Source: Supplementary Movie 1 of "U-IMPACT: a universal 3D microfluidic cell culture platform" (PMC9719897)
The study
The authors build an injection-moulded plastic culture chip in a 96-well format, with three channels and a spheroid zone, and test it with several 3D co-cultures, including blood vessel models, tumour spheroids and neurospheres.

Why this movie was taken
It is the microbead assay of the vasculogenesis model. Human umbilical vein endothelial cells and human lung fibroblasts were mixed in fibrin gel in the middle channel; after 4 days more endothelial cells were added to both side channels. The matching figure panel is from day 6. Green is the endothelial (vascular) network; the paper's endothelial label is 488 Ulex europaeus agglutinin 1, though its use in this movie is not stated. Red is 2 µm microbeads. No separate fibroblast label is described. Single panel, confocal, real time: 57 frames, about 0.14 s apart, with a printed clock from 0.00 to 7.84 s. Scale bar 50 µm.

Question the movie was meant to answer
Where are the beads relative to the green network, and do they move, and if so along what paths?

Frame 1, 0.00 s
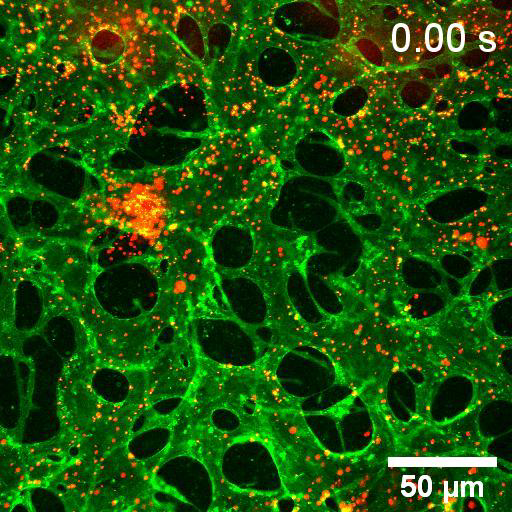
Endothelial cells and lung fibroblasts were mixed in fibrin gel so that the endothelium could assemble into a vascular plexus. In vasculogenesis cultures generally, endothelial cells link into cords, hollow them into lumens and remodel them, while fibroblasts supply growth factors and matrix. The endothelial cells added to the side channels probably help those lumens open to the channels, as in related chips. The 2 µm beads test this: in a perfusable network, a pressure difference should carry them along the lumens, while gel or leaky walls would trap or divert them.

The endothelium has already merged into a broad, continuous sheet-like plexus. It surrounds many rounded islands, mostly about 15–35 µm wide, which are probably fibrin matrix containing unlabelled fibroblasts. Brighter endothelial borders line many islands, and thin strands, perhaps cell processes or slender vessel segments, cross some.

Most beads lie over the endothelial area, as expected if they entered lumens, though one optical view cannot separate luminal beads from those stuck to or taken up by cells. A dense aggregate beside one island suggests a site of trapping, and some beads overlie that island and the large one above, so confinement is not absolute, or these beads lie at another depth. Whether any bead is moving cannot yet be judged.

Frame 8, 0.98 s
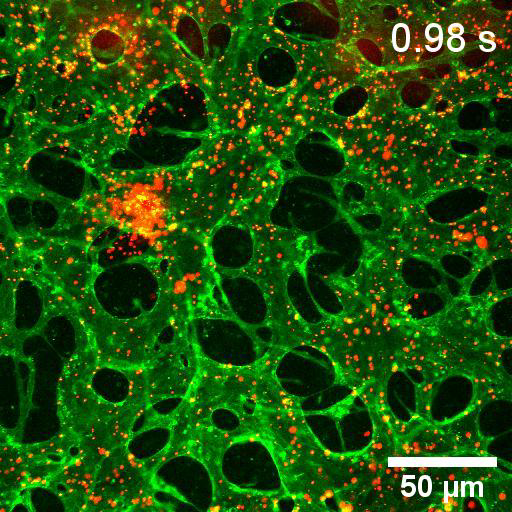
The network is carrying fluid, and the flow already has a direction. In under a second many beads change position within the endothelial area, whereas diffusion would move a 2 µm bead only about a micrometre. Beads in the passage beside the central round island shift away from the broad lumen, those in the channel above the paired lower-right islands run inward from the movie's edge at roughly 50–60 µm/s, and others converge on the upper-central island's flank. Flow, probably pressure-driven, must be carrying them. The dim areas are therefore probably open lumens, with the islands standing in them like pillars.

Beads travel at very different speeds within one plexus. Slower ones creep along at several micrometres per second and can be followed singly, as expected near a wall in laminar flow; those in the broad lumen move too far between frames to match securely.

A second population stays put: the aggregate, many beads lining island edges and those over the large island, probably stuck to endothelium, taken up by cells or lodged in matrix. I see no mobile bead crossing an island interior, and the endothelial walls hold their shape.

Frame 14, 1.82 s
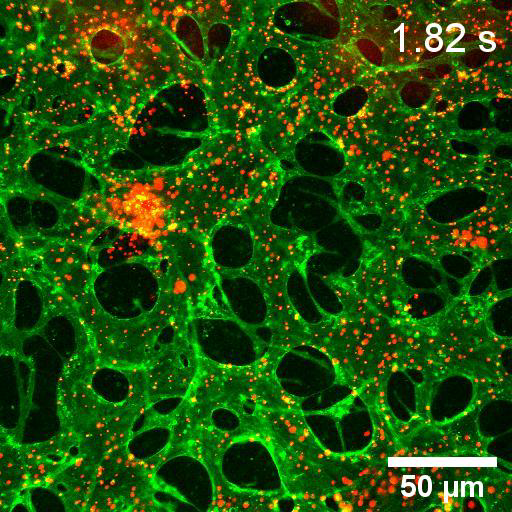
Flow continues through the same lumens, and the narrower passage beside the central round island is open. A compact cluster of beads moves along it from 1.40 to 1.68 s, about 13 µm away from the broad lumen, at roughly 45 µm/s. Its path runs between the islands, so side passages between pillars connect with the wide lumen and drain it.

The broad lumen beside the dense aggregate holds somewhat more beads from about 1.1 s onward than before, and so does the wide endothelial area at lower right. Part of this may be a rising bead supply, part chance spacing of suspended beads or beads entering focus.

Not all beads travel with the stream. In the lumen left of the large round island beneath the aggregate, one bright bead that also carries endothelial signal, perhaps attached to cell debris, slides away from the aggregate and slows as it nears the endothelium bordering that island. Many other beads on bright endothelium do not move, consistent with binding or uptake, and those over the large upper-left island keep their spacing. The walls do not visibly deform.

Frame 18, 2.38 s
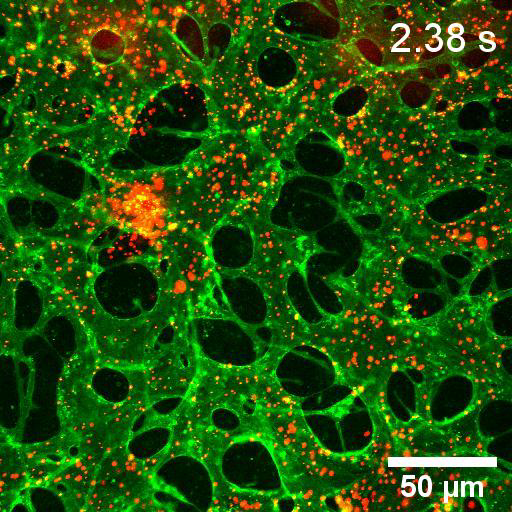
The plexus keeps carrying beads along the same directions, with slow beads sliding past islands while faster ones are replaced between frames. Several beads can be followed converging on the upper-central island's right flank, and others run down the lumen left of the partitioned island, so the branches share one coherent flow. The number in the broad lumen rises and falls, thinning by about 1.96 s and refilling by 2.24 s; chance spacing of suspended beads could produce swings of this size, so they need not be separate batches.

The slowing bead beside the large round island beneath the aggregate now creeps at only a few micrometres per second next to the endothelium, probably through repeated wall contact.

Attachment appears to vary in strength. In the small cluster near the right edge, below the elongated island, several beads leave or spread out by 2.10 s while a compact clump stays, as if some were loosely held or passing beside a stuck core. The dense aggregate persists without blocking the lumen beside it, and the endothelial borders hold their shape.

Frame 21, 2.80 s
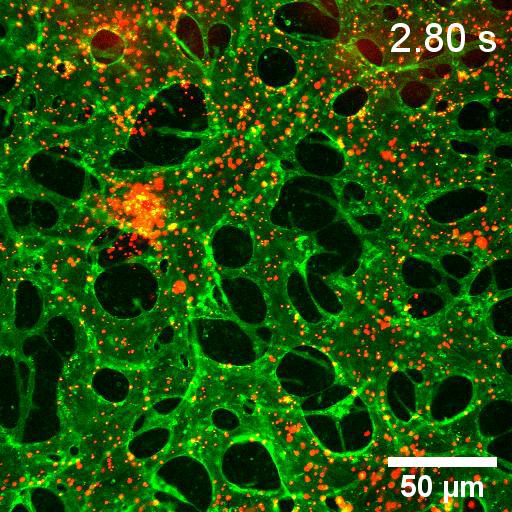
The lumens are still perfused, with the stream entering the broad lumen from the space beside the large upper island and heading toward the aggregate and the central round island. The central part of this lumen is crowded at 2.38 s, thins by 2.52 s and refills mostly at its upper end by 2.80 s. Refilling at the upstream end fits this direction, but random spacing of beads could look the same. In the upper-left lumen, slow beads can be followed moving away from the broad lumen, so the plexus has several outflow routes.

Stuck and carried beads now separate more clearly. Lower in the broad lumen, loose beads beside one large clump come and go while the clump holds its place. The group to the left of the large island, the beads ringing the round island near the top and those over the island beneath the dense aggregate also keep their arrangement. Adhesion to or uptake by endothelium probably holds many of these, while those over islands may be lodged in matrix. The network walls do not visibly move.

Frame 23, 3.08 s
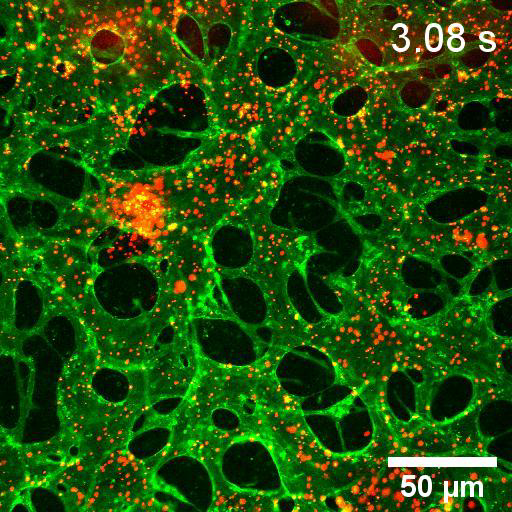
The plexus is still perfused through connected lumens. In the broad lumen below the large island the fast beads are replaced in each frame, while its upper part stays well loaded. The passage beside the central round island is sparse at 2.80 s and holds more beads by 3.08 s; as the stream there runs away from the broad lumen, these were probably delivered from it. The wide endothelial area at lower right holds about as many beads as before, and the small group left of the partitioned island thins as its beads slide on along that island's edge. Such local changes need not mean that bead-rich fluid is being diverted from one branch to another.

Retention differs between sites. The large clump low in the broad lumen keeps its place, and so does a single bead beside it, probably held by adhesion. The clump right of the upper-central island stays put but changes outline as loose beads approach along the stream that converges there. One bead over the partitioned island does not move, consistent with lodging in matrix.

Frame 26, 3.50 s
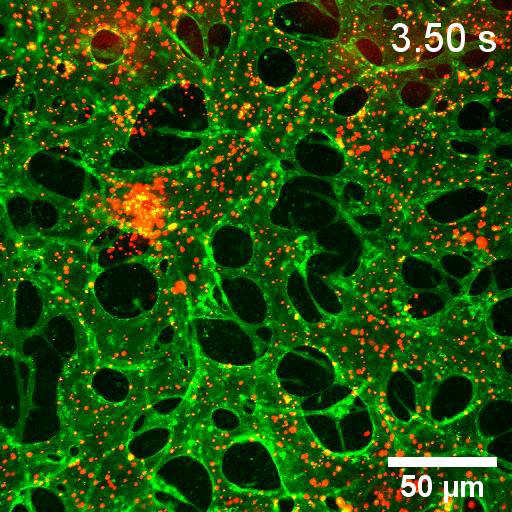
Flow through the plexus continues, and a train of beads now moves along the upper-central island's right flank. Loose beads that lay against the fixed clump at 3.08–3.36 s travel past it into the gap between clump and island by 3.50 s, at roughly 35 µm/s. They follow the same converging paths as slower beads around them, so this is transport around an obstacle, with no sign of capture. Beads also reappear left of the partitioned island.

A true capture is completed elsewhere. The bead that had been slowing beside the large round island beneath the aggregate comes to rest on that island's endothelial border by 3.50 s. Slide, slow and stop is what adhesion to the wall would produce, although the label cannot show what binds it.

The passage beside the central round island keeps beads in every frame. The neighbouring island interiors gain no obvious beads, which fits an intact endothelial boundary; fibrin's fine mesh would also be expected to block 2 µm beads, so this says little about leakage of smaller molecules.

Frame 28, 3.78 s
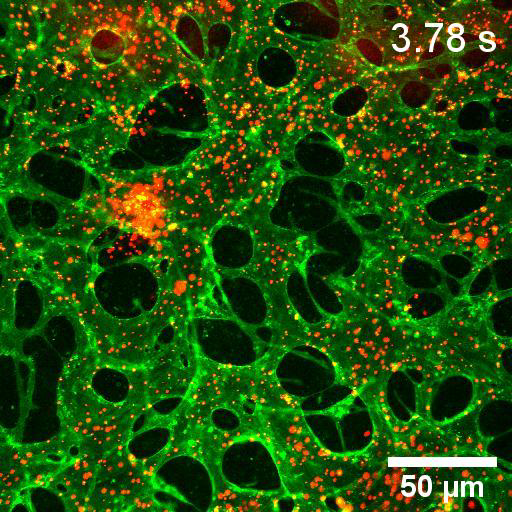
The crowd of loose beads beside the upper-central island was passing through. It thins sharply between 3.50 and 3.64 s and has not re-formed by 3.78 s, while the clump beside it keeps its place. Having approached as a moving train, these beads probably continued around the island's upper edge, where the stream runs toward the broad lumen. Clearing a patch roughly 10 µm wide in 0.14 s implies tens of micrometres per second, much faster than the beads sliding slowly along nearby walls. Such a range is expected if flow is fastest in the middle of a lumen.

Perfusion continues elsewhere. The broad lumen stays loaded, and by 3.78 s more beads gather in the passage beside the central round island. The newly stopped bead on the border of the large round island beneath the aggregate has not moved since 3.50 s, and a few beads on other bright endothelial borders also stay put, probably bound or internalised.

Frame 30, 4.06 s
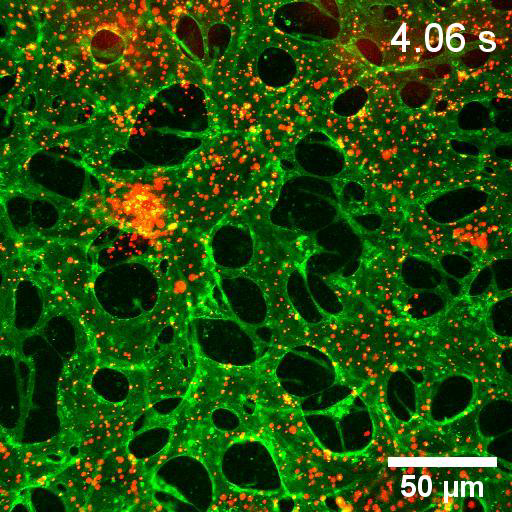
The plexus is still perfused, and the side passage beside the central round island moves its beads onward. A group present at 3.78 s lies nearer the far end by 3.92 s, and only a few beads remain at 4.06 s. A small cluster within it can be followed for several micrometres at about 20–25 µm/s, away from the broad lumen, the same direction as the cluster at 1.40–1.68 s. This shows an open, draining channel and not a dead-end pocket.

Near the right edge, below the elongated island, beads crowd around the fixed clump by 4.06 s, where they had thinned around 2.10 s. Most probably pass or pause beside this stuck core, but two small beads at its edge have stopped by now; whether they adhere will show only if they stay. Beads on the bright endothelial border beside the large central island hold their places while neighbours in the broad lumen are replaced, as expected if they are bound or internalised.

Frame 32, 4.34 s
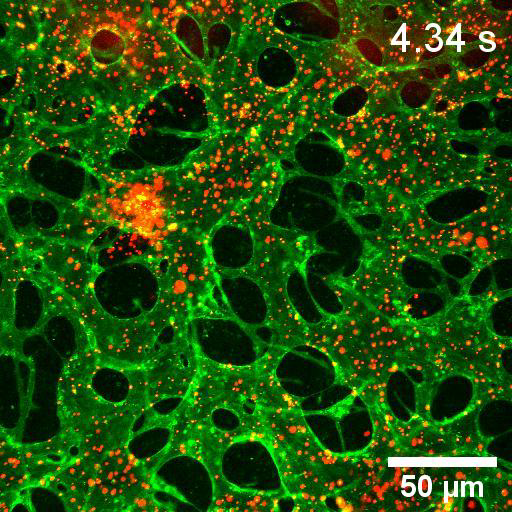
The plexus is still perfused, and the beads that crowded around the fixed clump near the right edge, below the elongated island, have now mostly gone. The crowd is still there at 4.20 s but by 4.34 s has shrunk to the compact core and its neighbours. Most newcomers therefore did not adhere: they were probably carried past or briefly slowed beside the core. Two small beads that stopped beside it by 4.06 s have not moved, however, so the site both obstructs passing beads and retains a few.

Elsewhere, the broad lumen below the large island stays loaded as fast beads replace one another, and at its lower end loose beads gather just above the fixed clump by 4.34 s. Another group appears at lower right, beneath the partitioned island's level. Slow beads still converge along the upper-central island's right flank and run past the partitioned island, so the directions of flow are unchanged. The endothelial borders and the dense aggregate hold their places.

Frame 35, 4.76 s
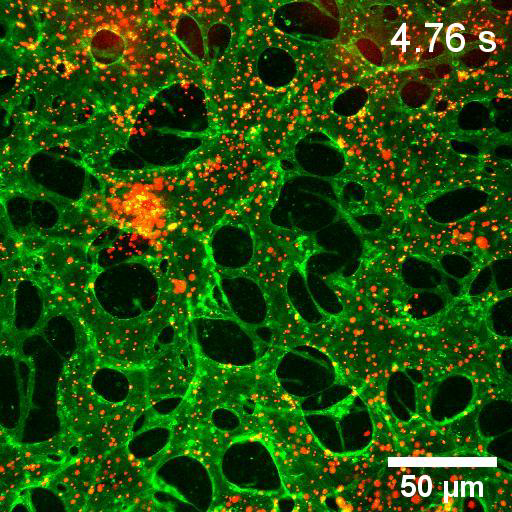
The plexus is still perfused, and the side passage beside the central round island carries another group of beads. A loose cluster lies midway along the passage at 4.48 s, has spread by 4.62 s, and other scattered beads take its place by 4.76 s. The passage is thus being resupplied and does not empty between groups. The wider pattern of flow away from the broad lumen is unchanged.

In the broad lumen, a central group disperses by 4.48 s and the space refills by 4.62 s. By 4.76 s many beads lie against the bright endothelial strand on its side nearest the central round island, perhaps because that wall guides or slows them. Some of these had already been lying still there before this interval, so part of the group is retained. Whether the newcomers adhere needs later frames.

The clump low in this lumen and the core near the right edge hold while their loose neighbours change. The matrix pillars and their endothelial borders do not visibly deform.

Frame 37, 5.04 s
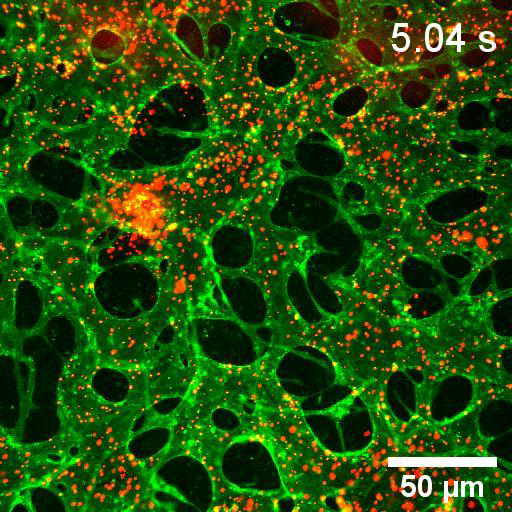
The endothelial strand beside the central round island both guides and retains beads. Some that lay along it at 4.90 s have moved on by 5.04 s, but at least four small beads there keep their places: three had been still since well before this interval, and one near its upper end has been still since about 4.90 s. They are probably bound or internalised. So two states coexist on one wall: a few beads retained, others only passing close to it.

In the same lumen, loose beads are now densest in the upper part, just below the large island. The stream runs from there toward the aggregate and the central round island, so these are probably newly arrived from upstream, though random spacing could contribute.

The endothelial area above the bottom-left islands becomes a little more crowded by 5.04 s, where beads arrive along the lumen leading down to it. The side passage keeps a moderate number of beads. The dense aggregate, the clump low in the broad lumen and the endothelial borders hold their places, so the routes themselves remain unchanged.

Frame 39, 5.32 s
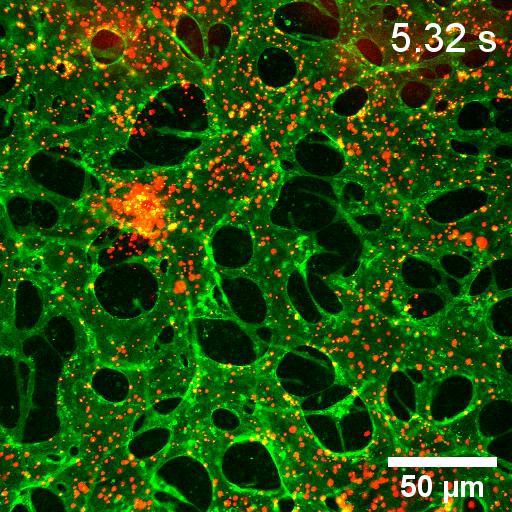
The plexus stays perfused, and the beads in the upper broad lumen are spreading out. They form a wide band below the large island at 5.04 s. By 5.32 s they are split between a group in the upper lumen and scattered beads near the dense aggregate, with a sparse stretch beside the endothelial strand. Suspended beads are probably spreading across a wide channel in which flow is faster in the middle than along the walls, and beads changing depth could contribute.

Lower in the same lumen, loose beads appear just above and beside the fixed clump at 5.18 s and still surround it at 5.32 s. As at 4.34 s, this probably reflects slowing or passage beside an obstacle; lasting capture is not yet shown. The area above the bottom-left islands stays crowded while its beads rearrange, so it is being resupplied and not simply emptied.

The side passage still carries scattered beads, and the endothelial borders, the dense aggregate and the beads over the large island hold their positions. Slow beads continue to converge along the upper-central island's right flank.

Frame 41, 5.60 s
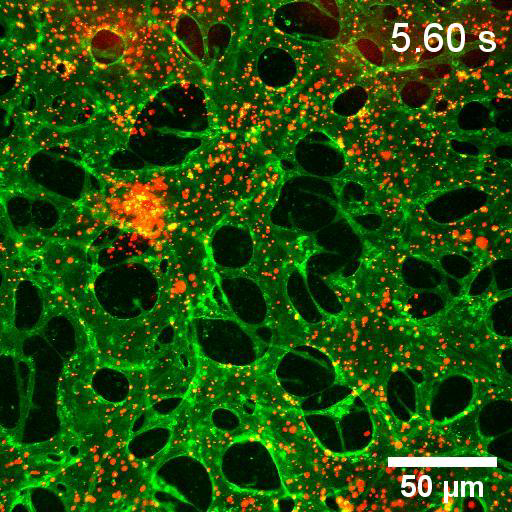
The plexus is still perfused, and beads are crowding into the wide lumen between the large upper island and the upper-central island. That space holds more beads by 5.46 s and is crowded by 5.60 s, while the broad lumen just below stays loaded and its beads spread toward the dense aggregate. This is the upstream entry to the broad lumen, so beads arriving from above would explain both, though random spacing or beads rising into focus could look alike. One unusually large bead, or small clump, shifts about 8 µm toward the lower lumen between 5.46 and 5.60 s. That is more than 50 µm/s, several times faster than the beads that creep along walls, and it points the same way as the slower beads in this lumen.

Low in the broad lumen, most loose beads around the fixed clump have gone by 5.60 s, leaving the clump and a few neighbours. They were therefore passing or briefly delayed, not captured. A few beads remain in the side passage, and the endothelial borders and matrix pillars do not visibly move.

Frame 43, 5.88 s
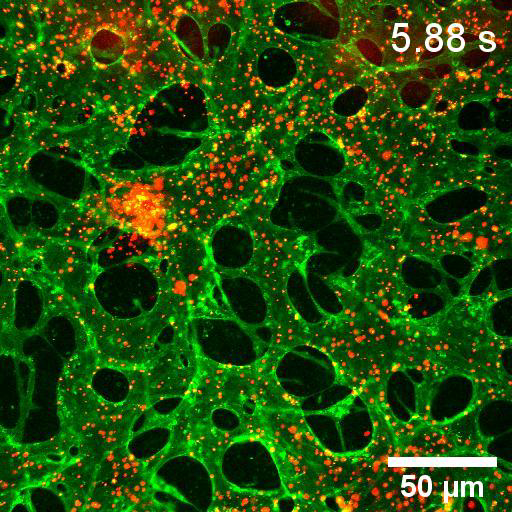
The fast stream in the broad lumen can now be followed directly. The unusually large bead or small clump noted at 5.60 s can be matched at four successive times from 5.46 s, along a nearly straight line from the upper lumen toward the space between the dense aggregate and the central round island. It covers about 30 µm in 0.42 s, or roughly 70 µm/s, far faster than diffusion. Its path agrees with the slower beads in this lumen and with the side passage, which drains the same way. Only this one fast bead is distinctive enough to follow, so its speed need not represent the whole lumen.

The crowd between the large upper island and the upper-central island thins by 5.74 s, while beads gather in the lumen just below and then spread farther down it by 5.88 s. Beads probably moved from one space into the next, though changes in depth could add to this.

The side passage keeps a moderate number of beads, and the lower clump, dense aggregate and endothelial borders hold their positions.

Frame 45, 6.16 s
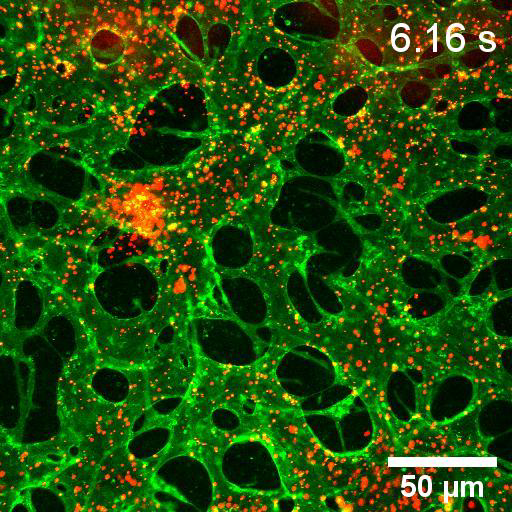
The plexus is still perfused, and the broad lumen passes its beads onward. The crowd below the large island at 5.88 s opens out by 6.02 s, leaving a tighter group on the side toward the upper-central island. A bead resembling the large one followed to 5.88 s lies about 9 µm farther along the same course at 6.02 s, beside the aggregate, now turning toward the fixed clump lower in the lumen. This probable fifth position keeps its speed near 70 µm/s. By 6.16 s the tighter group has loosened, beads lie more along the large island's lower edge and beside the dense aggregate, and several loose beads appear just above the fixed clump, where few were present at 5.88 s. This order fits the flow direction, although beads entering focus could look similar.

The arrivals beside the fixed clump could again be passing or slowing. The beads over the large island, the dense aggregate and the endothelial borders keep their places while the stream changes around them, so moving fluid, with no visible remodelling of the vessels, produces this redistribution.

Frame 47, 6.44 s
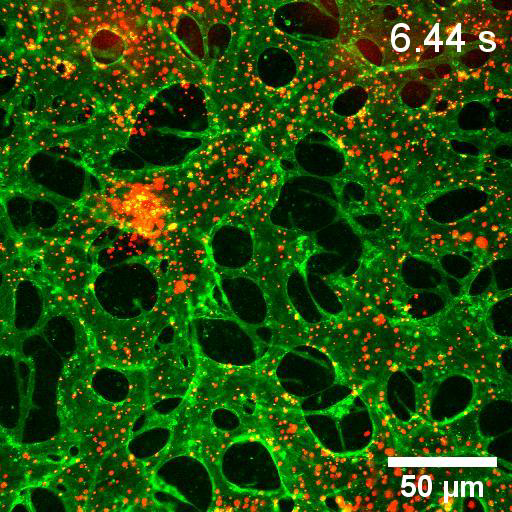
The plexus is still perfused, and the beads in the broad lumen are replaced as the stream moves through. The many beads beside the dense aggregate at 6.16 s have thinned by 6.30 s and remain sparser at 6.44 s, while a looser group on the side toward the upper-central island becomes a crowd in the middle of the upper lumen. Beads leaving toward the aggregate while others enter upstream fits the measured direction of this lumen, although these fast beads cannot be matched one by one.

Slower beads still can: some move along the lumen left of the large round island beneath the aggregate, away from the aggregate, and others past the partitioned island. So outflow continues on several sides of the pillars.

Beads still arrive just above the fixed clump at 6.44 s, while the clump keeps its place, so the site continues to be supplied and no lasting capture is shown. Beads on the bright endothelium between the large and upper-central islands hold their places beside the changing stream, probably bound or internalised. The side passage is more thinly loaded, and the endothelial borders do not visibly move.

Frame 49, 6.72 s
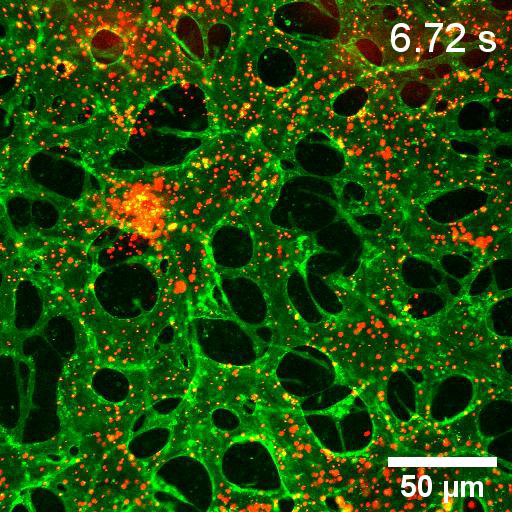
The plexus is still perfused, and the group of beads in the upper broad lumen is dispersing. The tight group there at 6.44 s loosens by 6.58 s, and by 6.72 s its beads are scattered between the large island and the endothelial strand. This fits the flow direction followed earlier, although these fast beads cannot be matched one by one.

Two other branches are gaining beads. A small group builds in the side passage beside the central round island by 6.72 s, again on a route that drains the broad lumen. Near the right edge, below the elongated island, loose beads collect beside the fixed core at 6.58 s and form an almost continuous chain with it by 6.72 s. Most earlier newcomers here left and a few small beads stopped, so both passage and retention are possible now.

A few beads below the large island now overlap the endothelial signal near where similar ones lay at 6.58 s, perhaps a brief wall contact. The lower clump, dense aggregate and endothelial borders hold their places.

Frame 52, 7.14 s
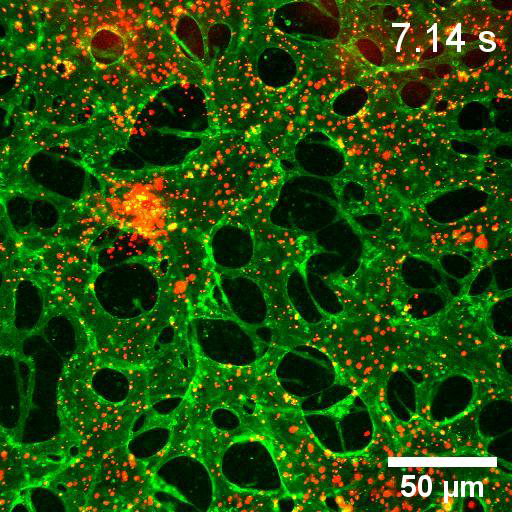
The plexus is still perfused, and the endothelium is retaining a few beads while most pass by. Just below the large island, the beads overlapping endothelial signal keep nearly the same positions and spacing from 6.72 to 7.14 s, while loose beads around them are replaced in every frame. I earlier suggested a brief wall contact; binding or uptake now looks more likely.

The chain beside the fixed core near the right edge has broken up by 7.14 s, leaving the core and a small group upstream of nothing but open lumen. Most chain members were therefore passing or slowed, but at least two beads in the small group have been still since about 4 s, so a few newcomers were kept.

In the broad lumen, the upper part is sparse at 6.86–7.00 s and partly refills by 7.14 s, probably from upstream, though random spacing and beads entering focus could contribute. The clump farther down keeps its place but changes outline, as if loose beads touch its edge. In the lumen left of the large round island beneath the aggregate, several slow beads can be followed moving away from the aggregate.

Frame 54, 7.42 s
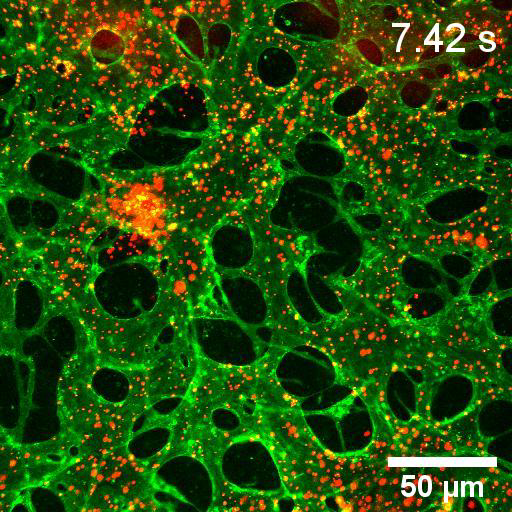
The plexus is still perfused, and beads now build up in the lumen left of the large round island beneath the aggregate. This branch carries more beads in each frame from 7.14 to 7.42 s, as they come past the aggregate's flank and move on along the island. The rise is steady over successive frames, so a denser stretch of suspension is probably arriving, though slowing inside the branch could add to it.

The broad lumen again passes beads downstream. At 7.14 s its loose beads are spread across the upper and middle parts. By 7.28 s a compact group lies between the dense aggregate and the endothelial strand, and by 7.42 s that group has opened out while several beads appear just above the fixed clump farther down. This order fits the flow direction. The wide endothelial area at lower right thins.

The endothelium just below the large island still holds its overlapping beads in nearly the same places, strengthening the case for binding or uptake. Beside the core near the right edge, the small group also remains, and some of its beads have now been still for more than 3 s, which supports retention.

